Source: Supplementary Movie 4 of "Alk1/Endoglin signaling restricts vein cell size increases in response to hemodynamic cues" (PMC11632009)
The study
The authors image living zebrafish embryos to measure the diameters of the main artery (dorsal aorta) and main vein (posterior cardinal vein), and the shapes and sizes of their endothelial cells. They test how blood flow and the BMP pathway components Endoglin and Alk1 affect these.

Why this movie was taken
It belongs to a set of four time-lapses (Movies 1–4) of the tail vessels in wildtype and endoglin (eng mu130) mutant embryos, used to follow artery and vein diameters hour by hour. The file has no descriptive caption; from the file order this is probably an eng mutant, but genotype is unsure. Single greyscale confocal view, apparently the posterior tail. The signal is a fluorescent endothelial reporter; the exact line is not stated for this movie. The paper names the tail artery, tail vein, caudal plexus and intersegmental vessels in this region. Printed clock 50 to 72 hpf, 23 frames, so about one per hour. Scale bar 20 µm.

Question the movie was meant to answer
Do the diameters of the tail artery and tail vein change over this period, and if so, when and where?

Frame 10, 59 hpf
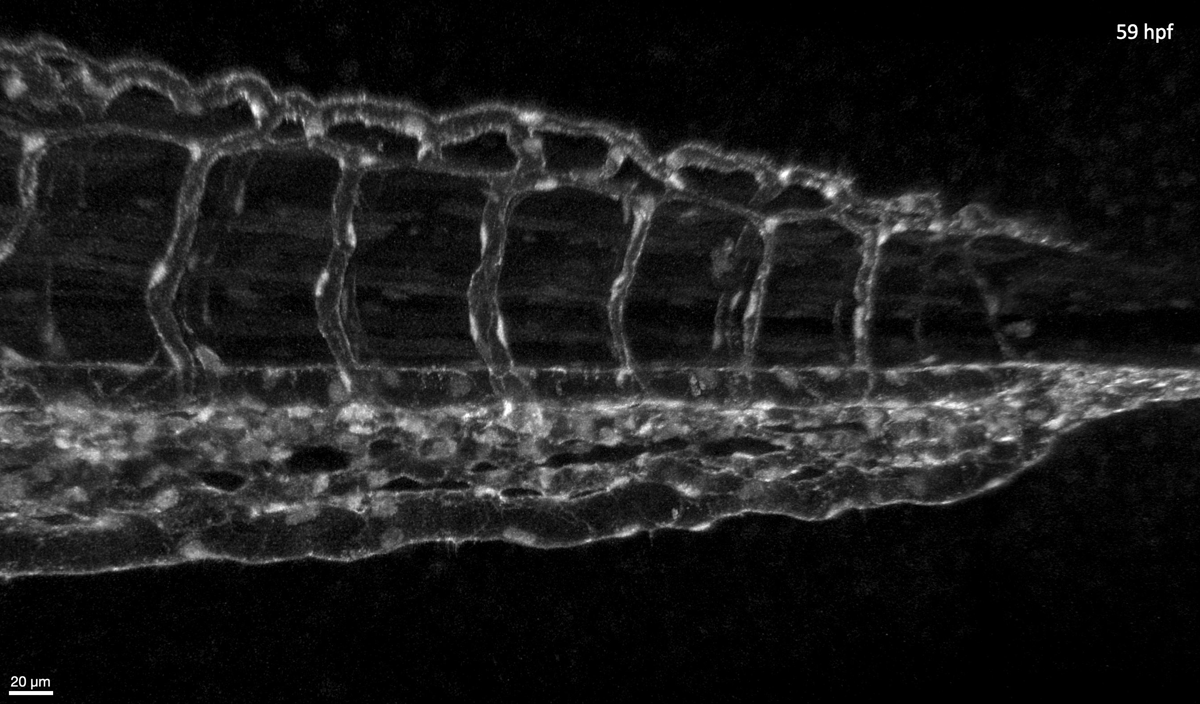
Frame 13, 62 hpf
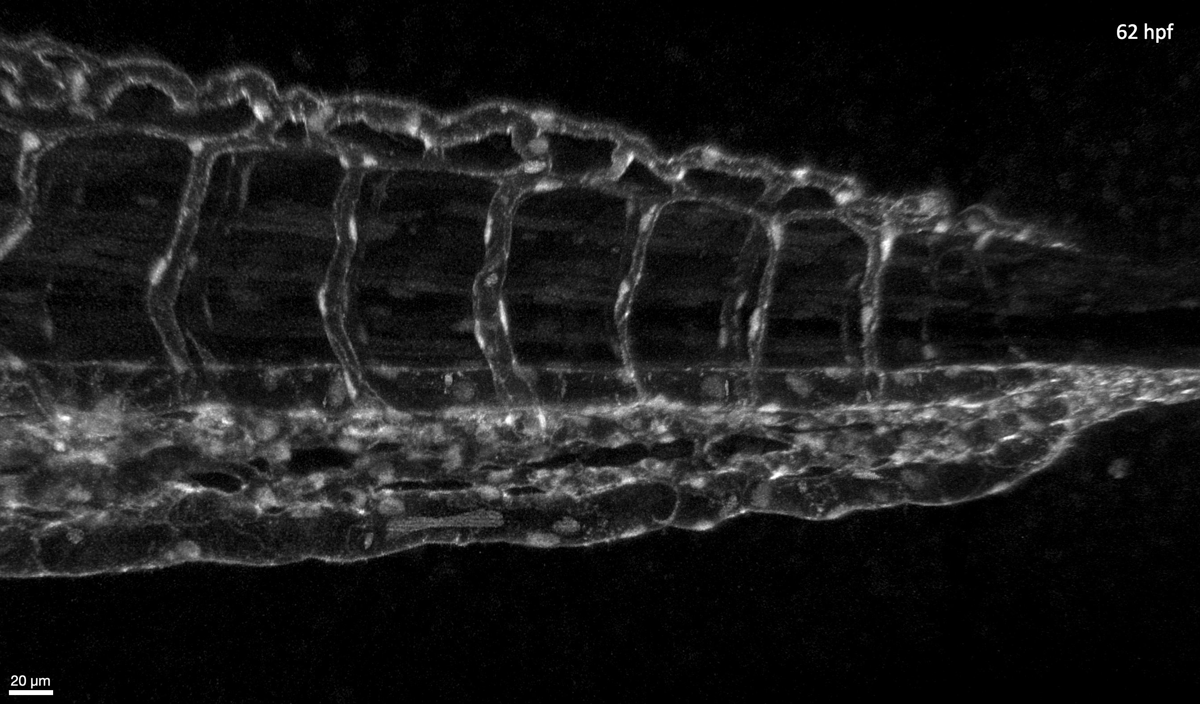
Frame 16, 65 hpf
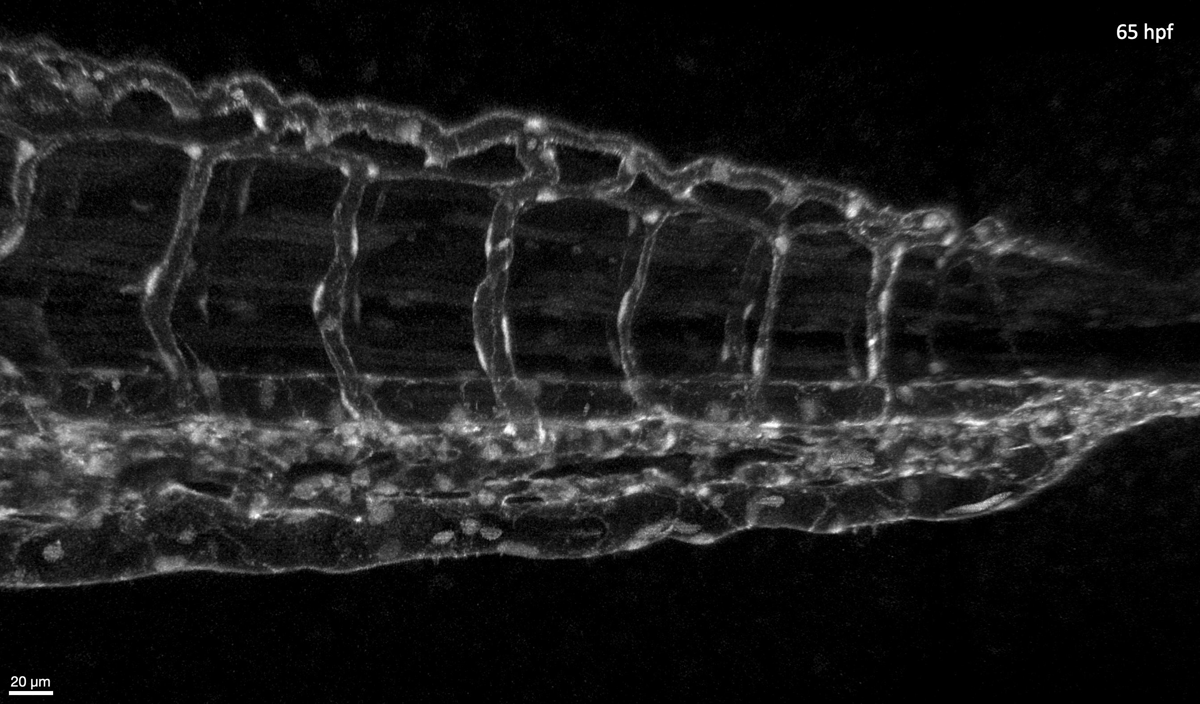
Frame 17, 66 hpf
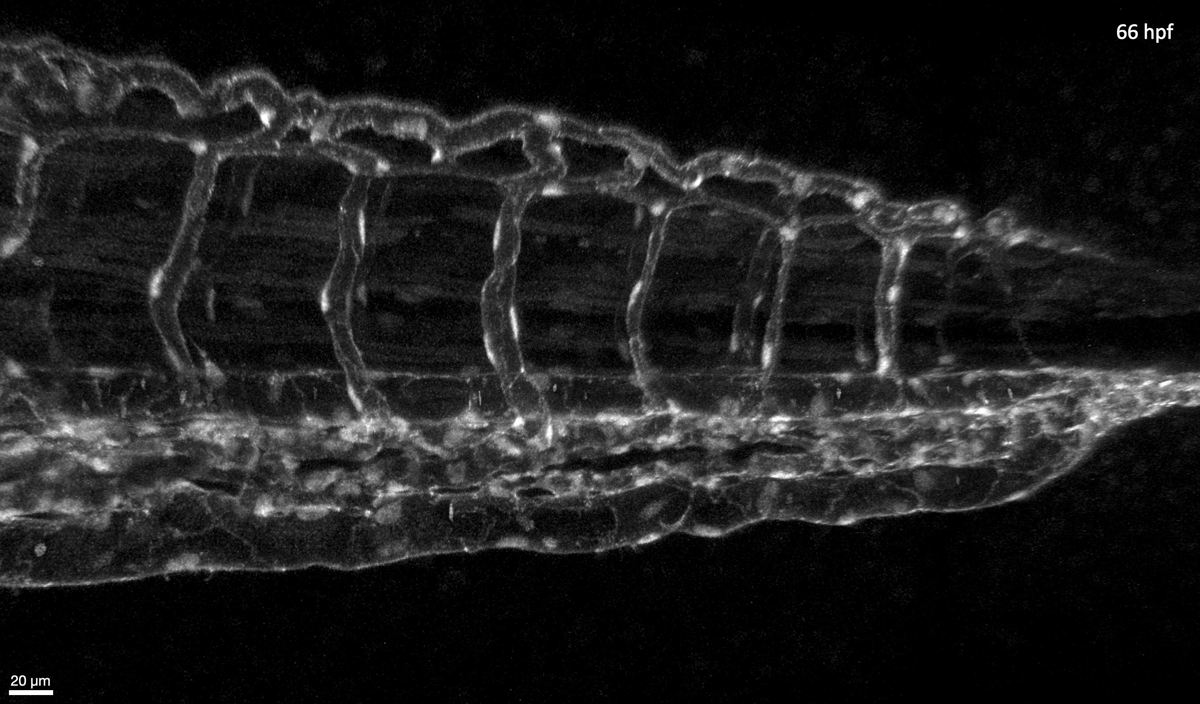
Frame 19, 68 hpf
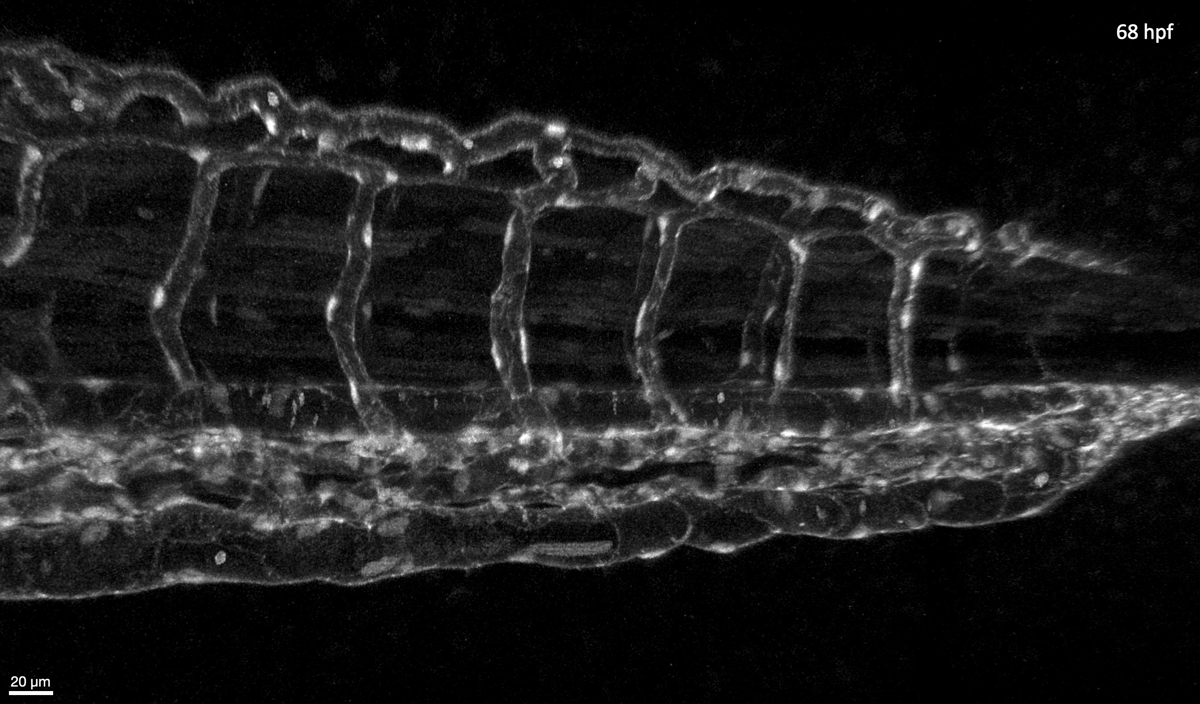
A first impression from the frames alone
An intersegmental vessel's foot appears to extend across the artery toward the venous plexus, as the vessel becomes more open. Frames: until about 61 hpf this vessel mostly ends near the artery's roof in a small forked or ring-like foot. From about 62-65 hpf a curved, double-edged foot crosses the artery's outline to its lower border, an elongated labelled body lies in it from about 67 hpf, and the shaft shows two clear walls. Established: venous connection converts some intersegmental vessels into veins. Inference: this could be late conversion to venous drainage, or a vessel keeping both links and forming an artery-to-vein shunt, which would matter in an Endoglin-deficient fish and could raise flow as the artery widens. The notes examined the lack of a new venous link only for a more posterior vessel. Projection could place a foot on the artery's side wall over its lumen.

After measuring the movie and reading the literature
A small tail artery may become a vein
In a live zebrafish tail, one of six small vessels that seemed to end on the main artery gains, between about 62 and 72 hours, a wide foot toward the veins while a bright body, probably a cell nucleus, rises into it from the vein side; this fits the known way small arteries become veins, but blood flow was not seen.

What cannot be tested comes first: the file has no blood flow direction, depth, tracer or vessel-type reporter, so venous drainage or a shunt is not shown.

Intersegmental vessels (ISVs) begin as branches of the aorta. Venous sprouts then join them; some ISVs lose the aortic link and become veins, others drop the venous link and stay arteries. The first reader saw one ISV foot extend over the tail artery toward the venous plexus after about 61 hpf.

The pixels support most of this, in 1 of 6 feet followed here. At 50-60 hpf the foot is a bright fork on the artery roof above a ring or two legs. At 58-61 hpf no crossing exceeds ISV-free windows. At 62-66 hpf a slanted foot crosses well above them, and from 66-67 hpf two edges stand 8-11 µm apart. An elongated bright body, probably an endothelial nucleus since the line carries fli1a:nEGFP, then climbs about 11 µm in four hours, from the artery floor to its roof; this holds at three thresholds, although it is merged with floor signal until 68 hpf. The lower shaft widens, by a rough measure.

Some results go against the reading. Lines already reached the artery floor at 51-56 hpf, so one foot replaces another instead of a first crossing. At 67-68 hpf the foot score does not clearly beat its nulls.

The best reading, about 0.65, is late artery-to-vein conversion with a cell entering from the plexus side. Its main rival is an arterial side-wall opening reshaped under projection. Cell migration up newly venous ISVs (PMC6294260) and three-way links that resolve either way, with perfused transient shunts (PMC6737902), are both published. In the other movies, 0 of 3 show the identical sequence and 2 of 3 show related remodelling: in MOESM2 a bright body moves up a foot while a second arm fades; in MOESM1, presumed wild type, an ISV seems to lose its lower limb and keep a ring at the artery. Late remodelling is thus not clearly mutant-specific.

Nor is this foot likely to drive vessel widening: the paper dates that to about 58 hpf in the vein and 60 hpf in the artery.

The source paper uses ISVs as landmarks only, and Figs 1-5 do not show this; Suppl. Figs 5-6 were not available. What remains new is timing, 62-70 hpf, in one vessel of one probable mutant. Z-stacks of several wild-type and mutant tails from 48 to 80 hpf, with arterial and venous reporters and flow imaging, would test it.

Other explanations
(a) Vessel stays arterial; its opening on the artery's side wall is reshaped and projected over the lumen: about 0.2. For: rings and side-wall feet on other ISVs. Against: the bright body comes from the floor side and the foot re-forms at a new slant.
(b) Already venous at 50 hpf and only dilating: about 0.08. For: lines to the floor at 51-56 hpf. Against: near-null crossing at 58-61 hpf.
(c) Persistent artery-vein shunt with both links open to 72 hpf: about 0.05, not testable. Lumenised, perfused three-way links are normal transients; a retained aortic opening is neither seen nor excluded. The idea that it raises flow as the artery widens is untested; the paper attributes widening to vein cell enlargement, first significant in the posterior tail vein at about 58 hpf and artery at 60 hpf, before the two-walled foot.
(d) Focus or drift artefact: about 0.02. Ordered change over ten frames after registration; roof stable at y 365-370 except one bad fit at 68 hpf.

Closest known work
Nearest: PMC6737902 (Geudens 2019; opened, passages). Secondary sprouts form lumenised DA-ISV-PCV three-way links in most segments; at least 77.5% of future arterial ISVs pass through a perfused transient shunt; then either the DA link regresses (vein) or the sprout leaves (artery). Same: double link, thin aortic base, resolution. Differs: trunk, earlier (sprouting 30-32 hpf; stills 29 and 45 hpf).
PMC6294260 (Weijts 2018; opened, passages and discussion). Venous cells migrate upstream and displace arterial cells; fate largely complete by 40 hpf; late sprouts usually meet ISVs protected by arterial flow. Same: cell moving up into the ISV. Differs: earlier, trunk.
PMC11632009 (source; opened): diameters and cell shapes only.
PMC10110397, PMC10245139 (endoglin mutant fish): openings in search results only, not opened.
Left as new: only the late time (62-70 hpf) and posterior tail position, in one vessel of one probable mutant.

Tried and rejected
First automated roof/floor detection failed at 67-68 hpf and was replaced by a flank-column version (floor wrong at 71 hpf). The shaft-width tool jumped between 12 and 4 µm on the forward ISV, so it failed as a control and the target's width is only supportive. Box-mean foot intensity showed no useful change. The ridge score does not beat the nulls at 58-61 or clearly at 67-68 hpf; it does detect the forward ISV (14-49) in most frames, but falls below the null maximum there at 59, 67, 68 and 69 hpf. MOESM3 feet too crowded. Blood-cell streaks cannot give direction at one frame per hour. Searches found no report of ISV conversion after 50 hpf or in endoglin mutants; weak evidence of absence.

